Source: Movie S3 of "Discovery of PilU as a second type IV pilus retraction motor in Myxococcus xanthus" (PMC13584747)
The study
M. xanthus is a rod-shaped soil bacterium with two motility systems: adventurous (A) gliding, and social (S) motility, which depends on type IV pili that extend, attach and retract. The authors study PilT-like ATPases, using mutants, colony assays, localization and single-cell tracking, with and without calcium.

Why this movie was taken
It is one of a set comparing the A-motility-deficient parent strain (DK1217) with pilA, pilT and pilU deletion mutants. This one is the ΔpilT mutant, lacking the known pilus retraction ATPase. Cells were spotted on a 0.5% agar pad in 0.5% CTT with 2 mM CaCl2 and kept 1 h at 33°C in a humid chamber before imaging. Single panel, 60x objective, no fluorescent marker; the printed label reads IX-PH3 (apparently phase contrast) and cells appear dark. The caption states 30 min at 16 s intervals; the printed clock runs from about 19 s to about 33 min 22 s over 108 frames. Scale bar 20 µm.

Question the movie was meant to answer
Do individual cells of this mutant move over the agar surface during the recording, and if so, how much and how often?

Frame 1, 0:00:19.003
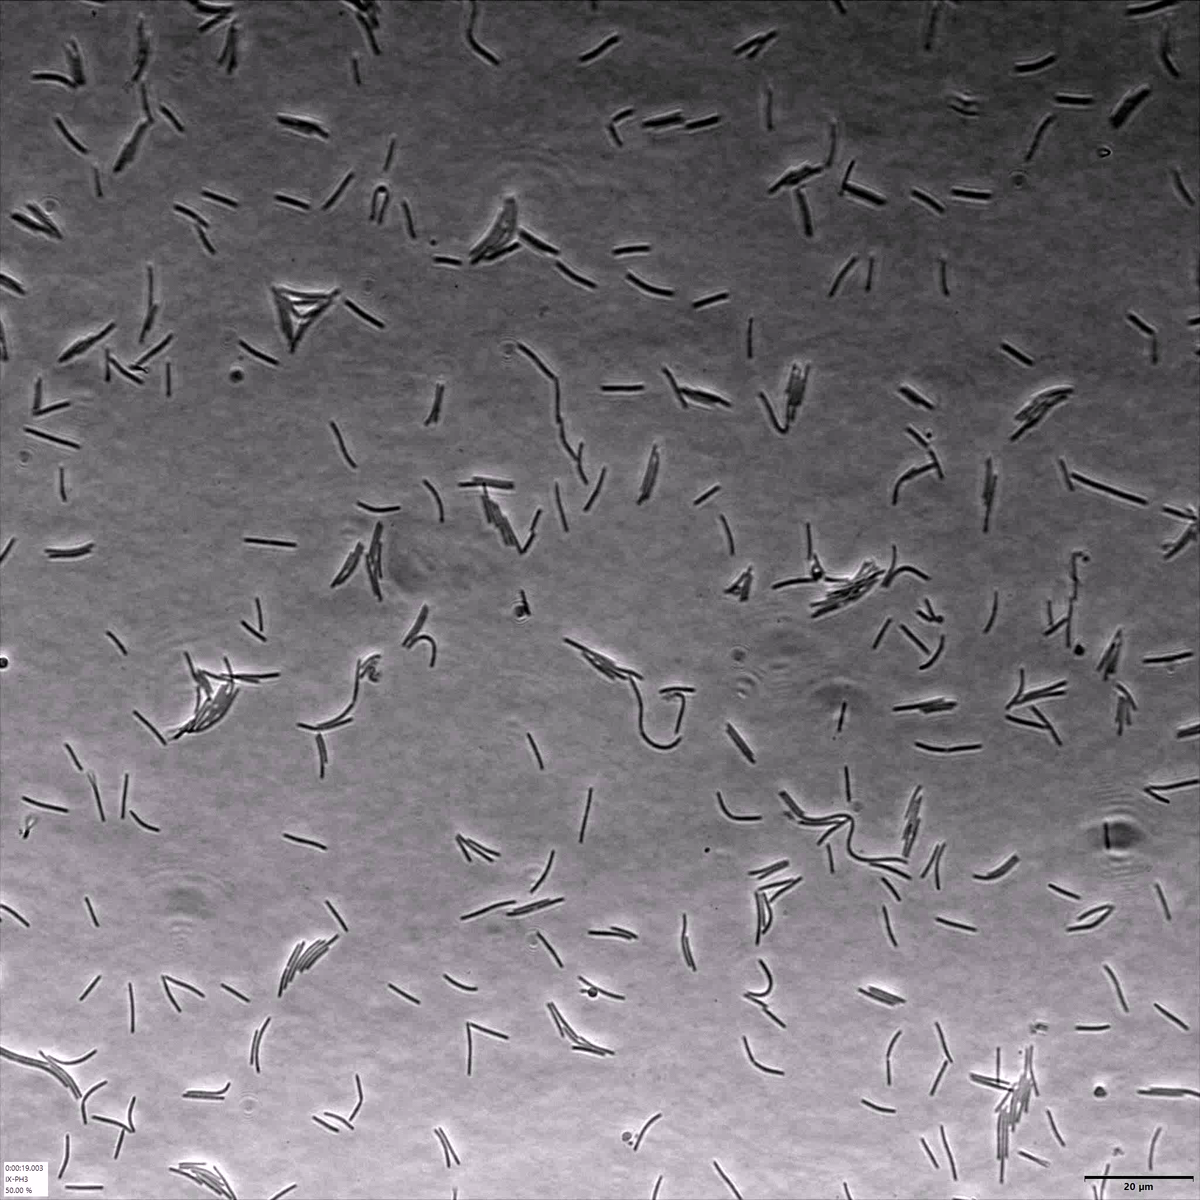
These Myxococcus xanthus cells have been left with one possible engine, and it lacks its usual retraction motor. Normally, type IV pili are built at the leading pole: PilB drives pilin assembly, the fibre sticks to the substrate or to a neighbour's surface polysaccharide, and PilT disassembles it from the base, hauling the cell forward. The A-motility defect of the DK1217 parent, presumably shared by this mutant, should remove gliding. Without PilT, cells can still be expected to make pili but not to retract them by the known route, so any sustained self-propelled travel would point to another source of retraction, perhaps a second PilT-like ATPase. The calcium may matter because, in Pseudomonas, calcium binding by the pilus protein PilY1 affects retraction.

After an hour on the pad, the cells lie flat as flexible rods, roughly 5–9 µm long, many alone and others aligned side by side or joined end to end in small groups. That contact is consistent with cohesion, but could also come from division or settling. The many isolated cells have room to move independently. Phase contrast does not resolve pili, and one frame cannot show motility; the test is whether single cells travel along their long axis, pause or reverse, rather than drift together.

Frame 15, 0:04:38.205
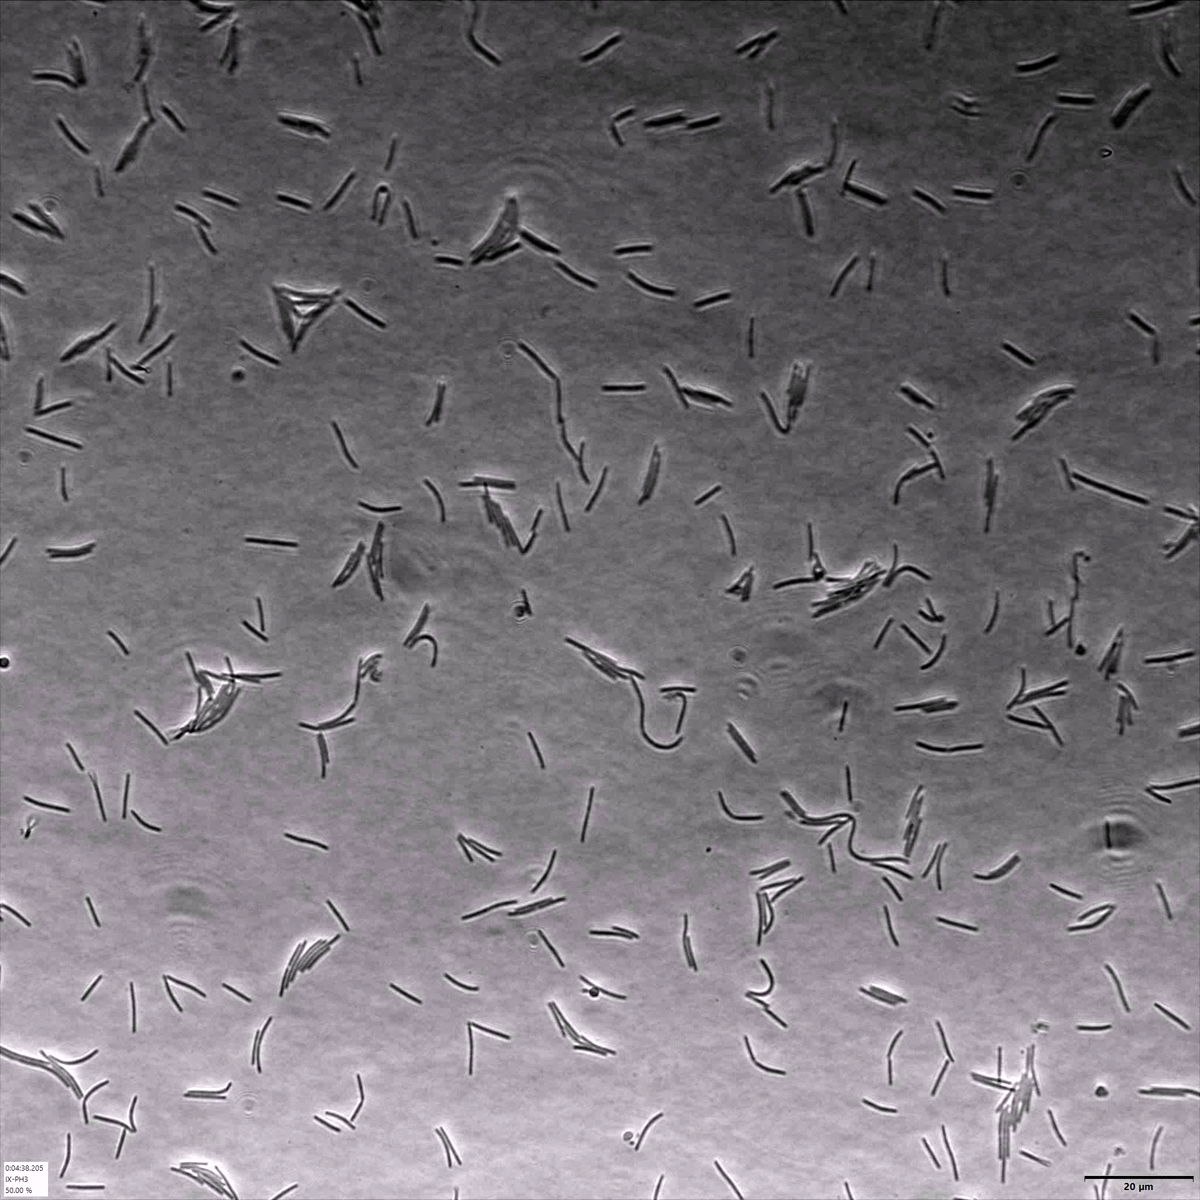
Over these four and a half minutes the cells of the ΔpilT mutant stay where they are. Isolated rods, side-by-side groups and end-to-end chains all keep their positions, angles and bends. The only displacement is a shift of a few tenths of a micrometre shared by the whole field, which is stage or pad drift rather than propulsion. No cell clearly advances along its axis, reverses, or joins or leaves a neighbour.

This is what would be expected if pili are made but not pulled in: without PilT, a fibre can anchor a pole without generating traction, and the presumed A-motility defect leaves no gliding to compensate. If another ATPase retracts pili here, it has not yet produced visible travel. Stillness alone cannot separate failed retraction from absent pili, strong adhesion or dead cells, and rare or delayed movements could still appear later.

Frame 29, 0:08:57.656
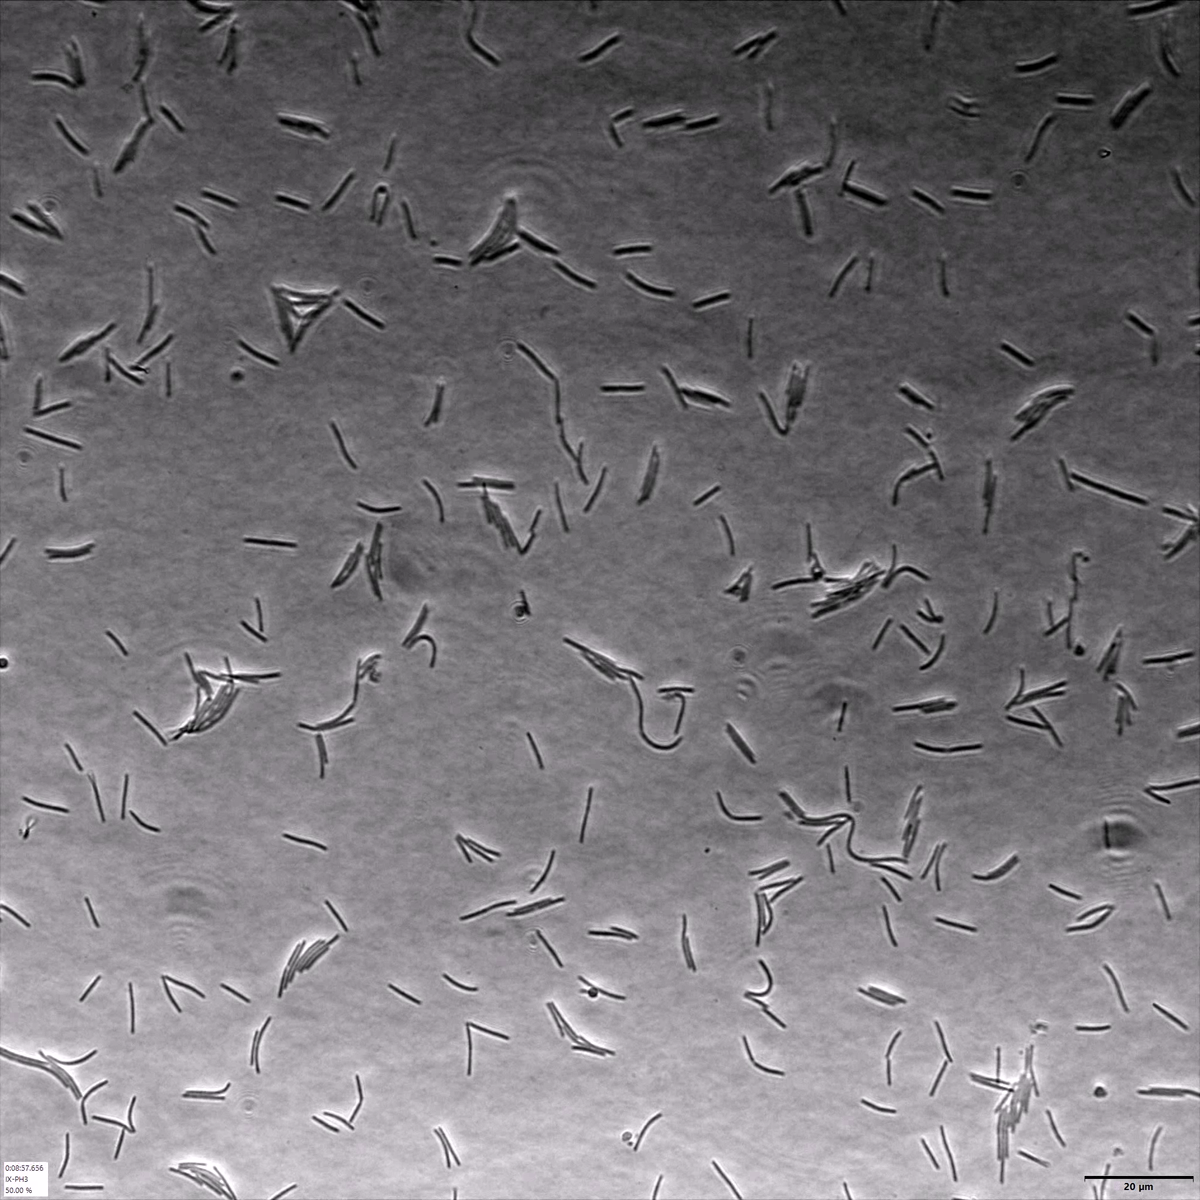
The ΔpilT cells remain parked through almost nine minutes of recording, and the contacts between them are as static as the lone rods. That matters because S-motility in *M. xanthus* usually works best between close neighbours, whose surface polysaccharide gives pili something to grip and is thought to trigger retraction. Here the side-by-side bundles, the triangular cluster and the long hooked chain keep their outlines, with no cell sliding past another or pulling free. A lack of nearby cells is therefore not enough to explain the stillness.

Isolated cells also show no out-and-back excursion in between, only the slight drift shared by the whole field. Slow creep below a few tenths of a micrometre would be missed. No obvious growth or division appears, which is unsurprising given a doubling time of several hours, so viability remains untested. Failed pilus retraction is still the likely cause, and rare later movements remain possible.

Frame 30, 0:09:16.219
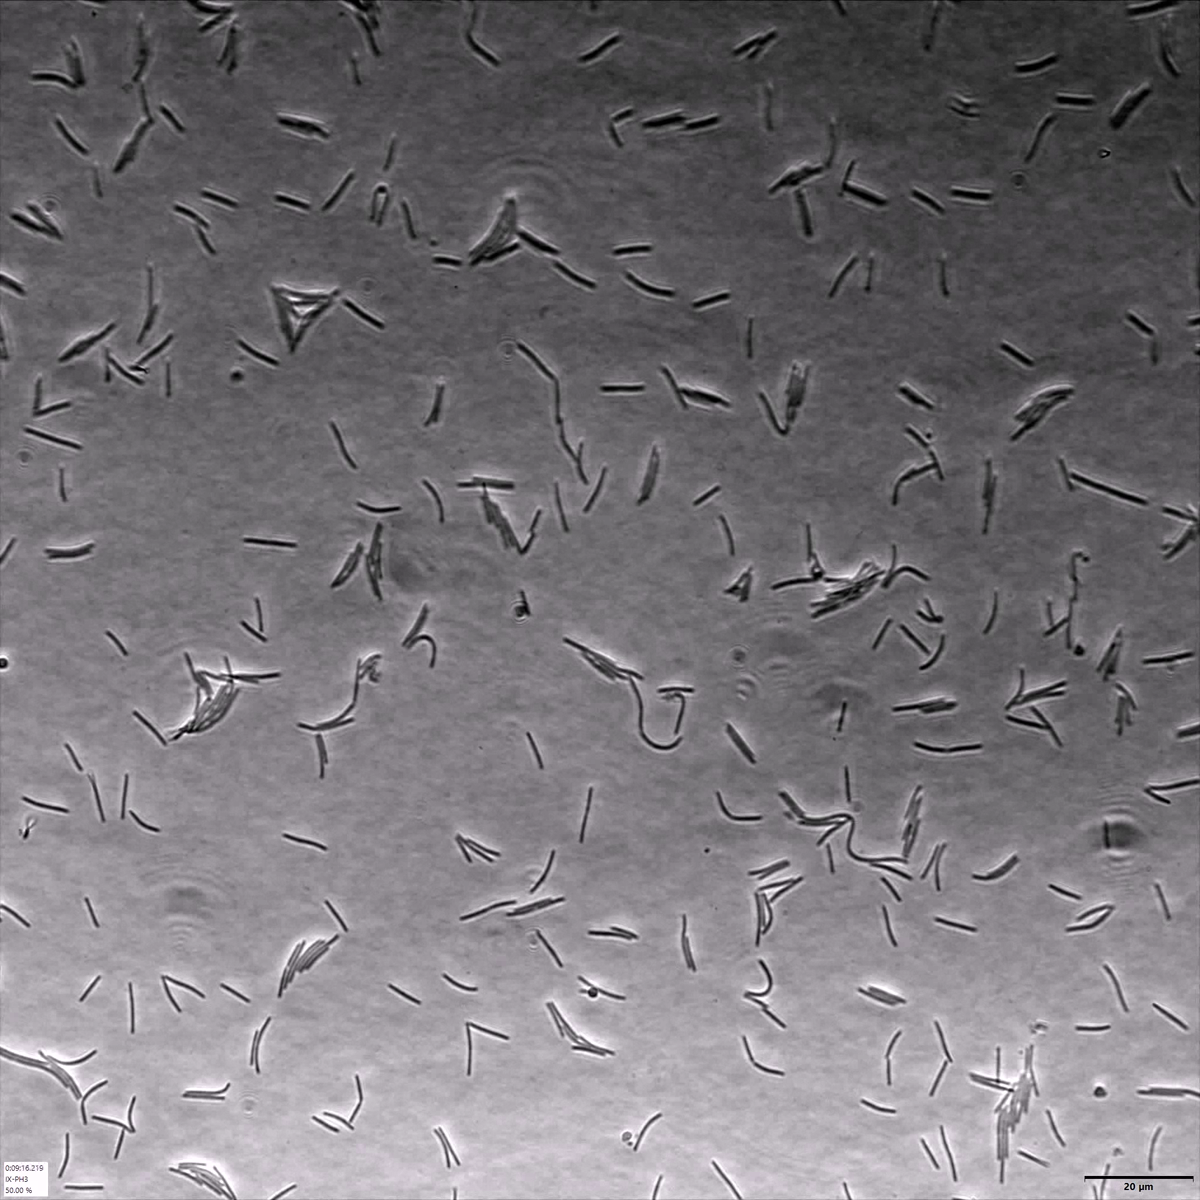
The ΔpilT cells do not visibly move over this 19 s step: lone rods and grouped cells keep the same positions, angles and contacts, so there is no sign of traction in this sample. In other work, S-motile *M. xanthus* cells typically travel a few micrometres per minute. A run at that pace would carry a cell about a micrometre in this time, which should be detectable here, although a short tug or slower creep might not be.

The sharply curved cell beside a small bundle also keeps its bend. A free, flexible rod would tend to spring straight, so this cell is probably held along its length by adhesion or the thin liquid film on the agar, unless the curvature is built into its wall. Such holding could add to the effect of lost retraction, but one short interval cannot separate the two or exclude rare movements later.

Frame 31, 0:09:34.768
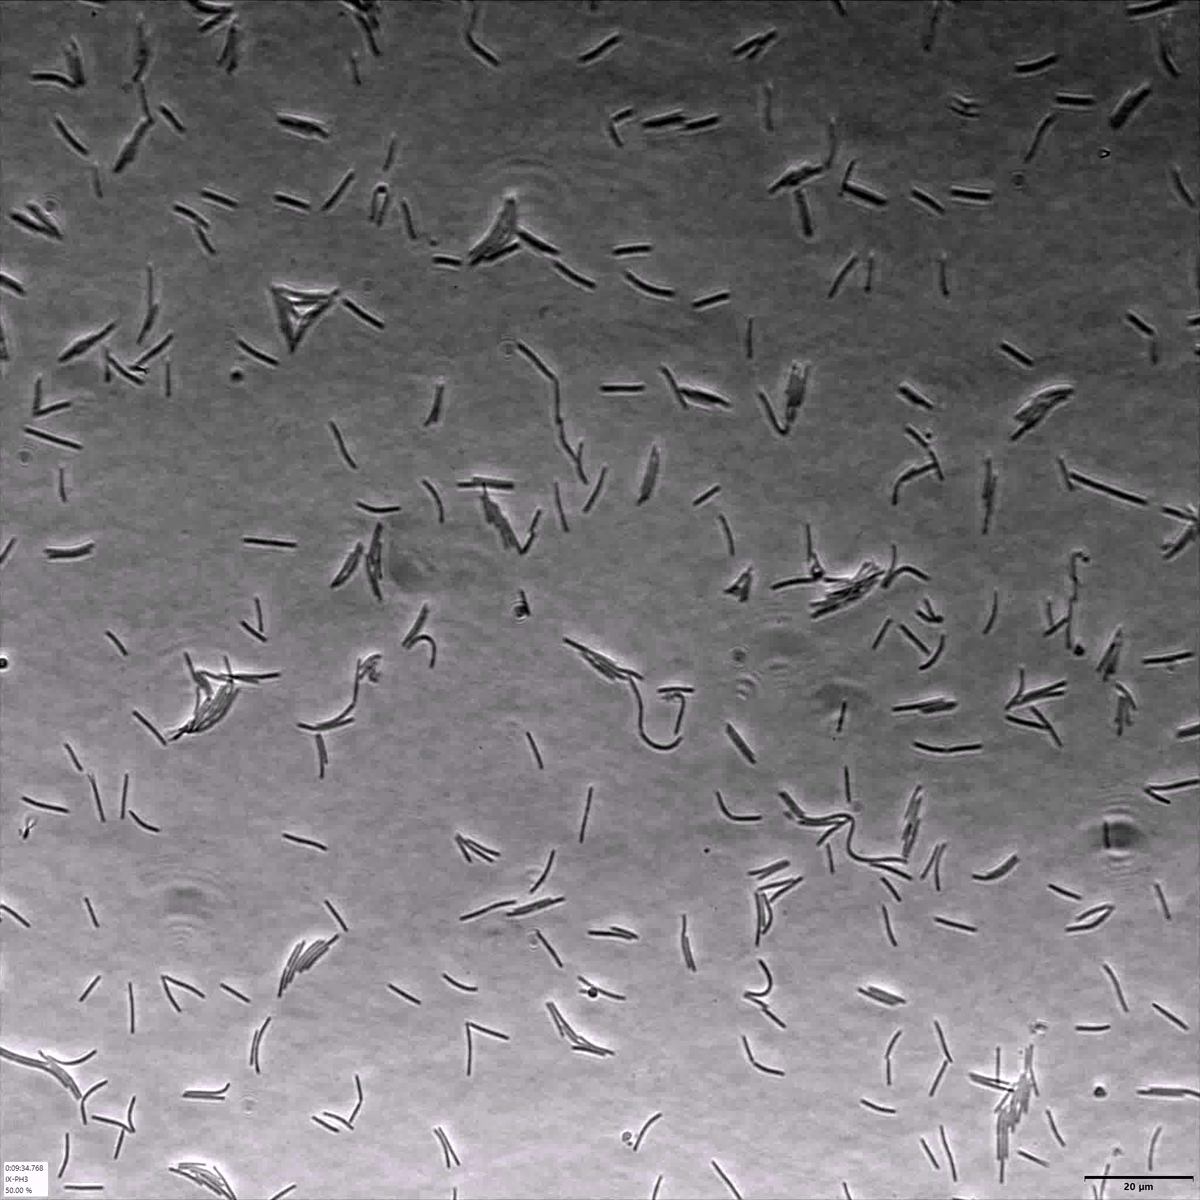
The ΔpilT cells again show no visible movement across this 19 s step. Lone rods, the bundles with their splayed ends and the cells touching pole to side all keep their positions, angles and contacts, so nothing suggests a pilus pulling on a cell body.

The free poles are also quiet: cells held in a group at one end do not swing or jerk at the other, as might be expected if a polar pilus attached, pulled and let go. In other work, motile *M. xanthus* reverses roughly every several minutes. The recording has now lasted about that long, so a brief pause around reversal is a poor explanation for a whole field of still cells. A lasting block fits better, probably unretracted pili together with surface adhesion, although these frames cannot weigh the two or rule out rare later movement.

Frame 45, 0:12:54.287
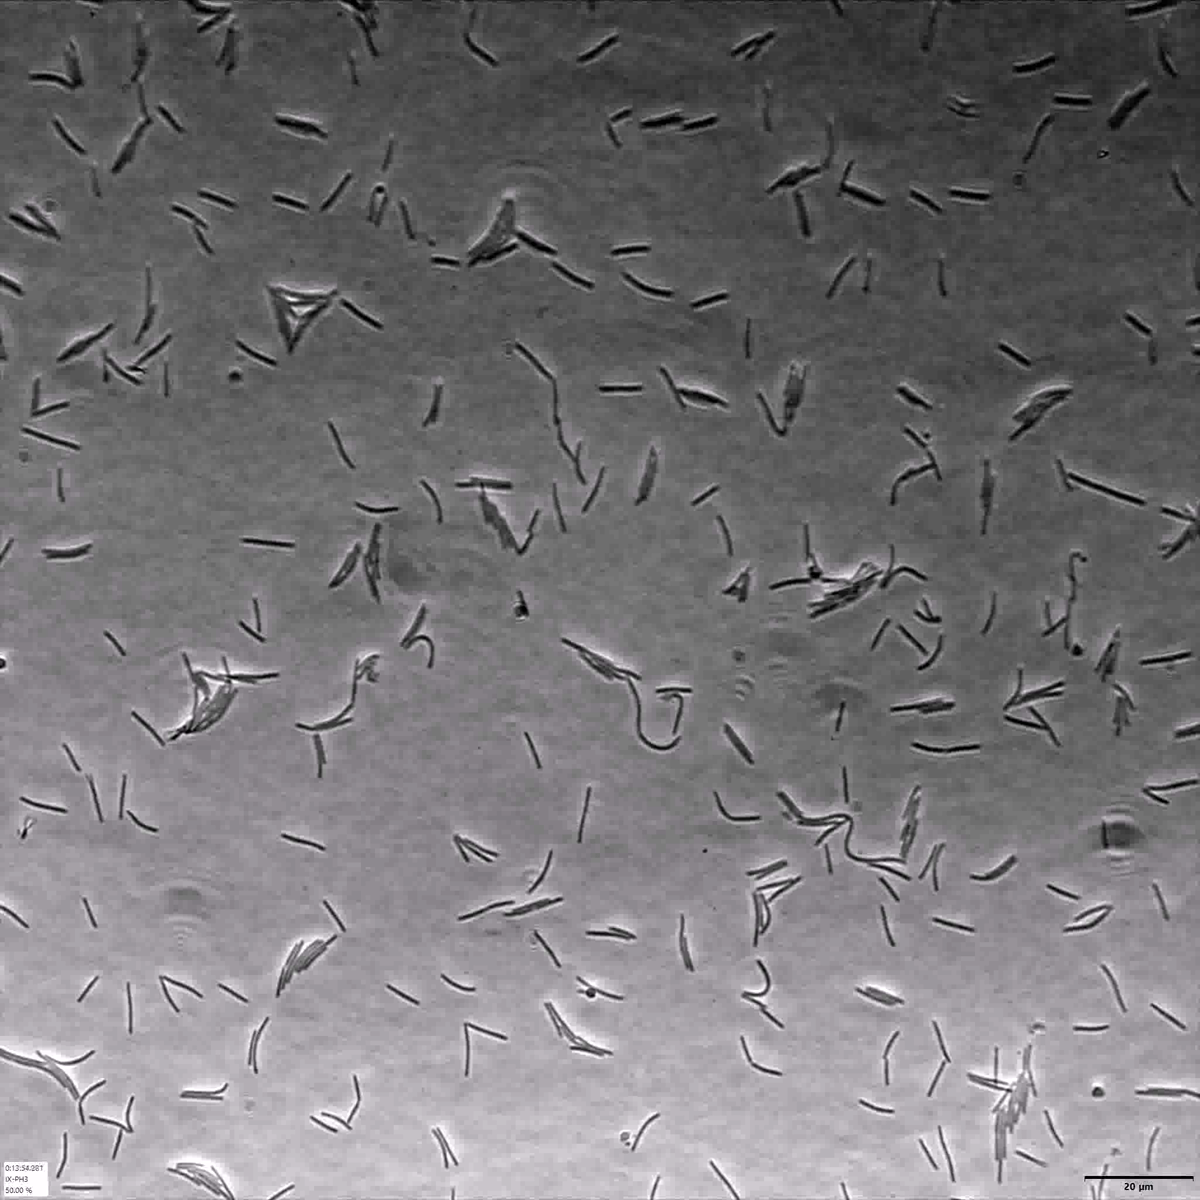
The ΔpilT cells make no visible progress over another 4 min 20 s. At typical S-motility speeds a cell could have covered more than its own length, yet single rods, bundles and the hooked chain keep their places and shapes. Cells and small particles lying on the agar shift together by about 0.3 µm, so the cells are riding with the pad or stage rather than pulling themselves along it.

The cells also do not pivot or jitter visibly. A rod tethered only by a polar pilus in free liquid should swing about that pole, so unretracted pili alone would not account for such firm holding. The cell bodies are probably also pressed down by the thin liquid film or stuck along their sides. Any remaining retraction ATPase has not overcome that hold so far, even with 2 mM calcium present, though whether it generates any force cannot be judged here.

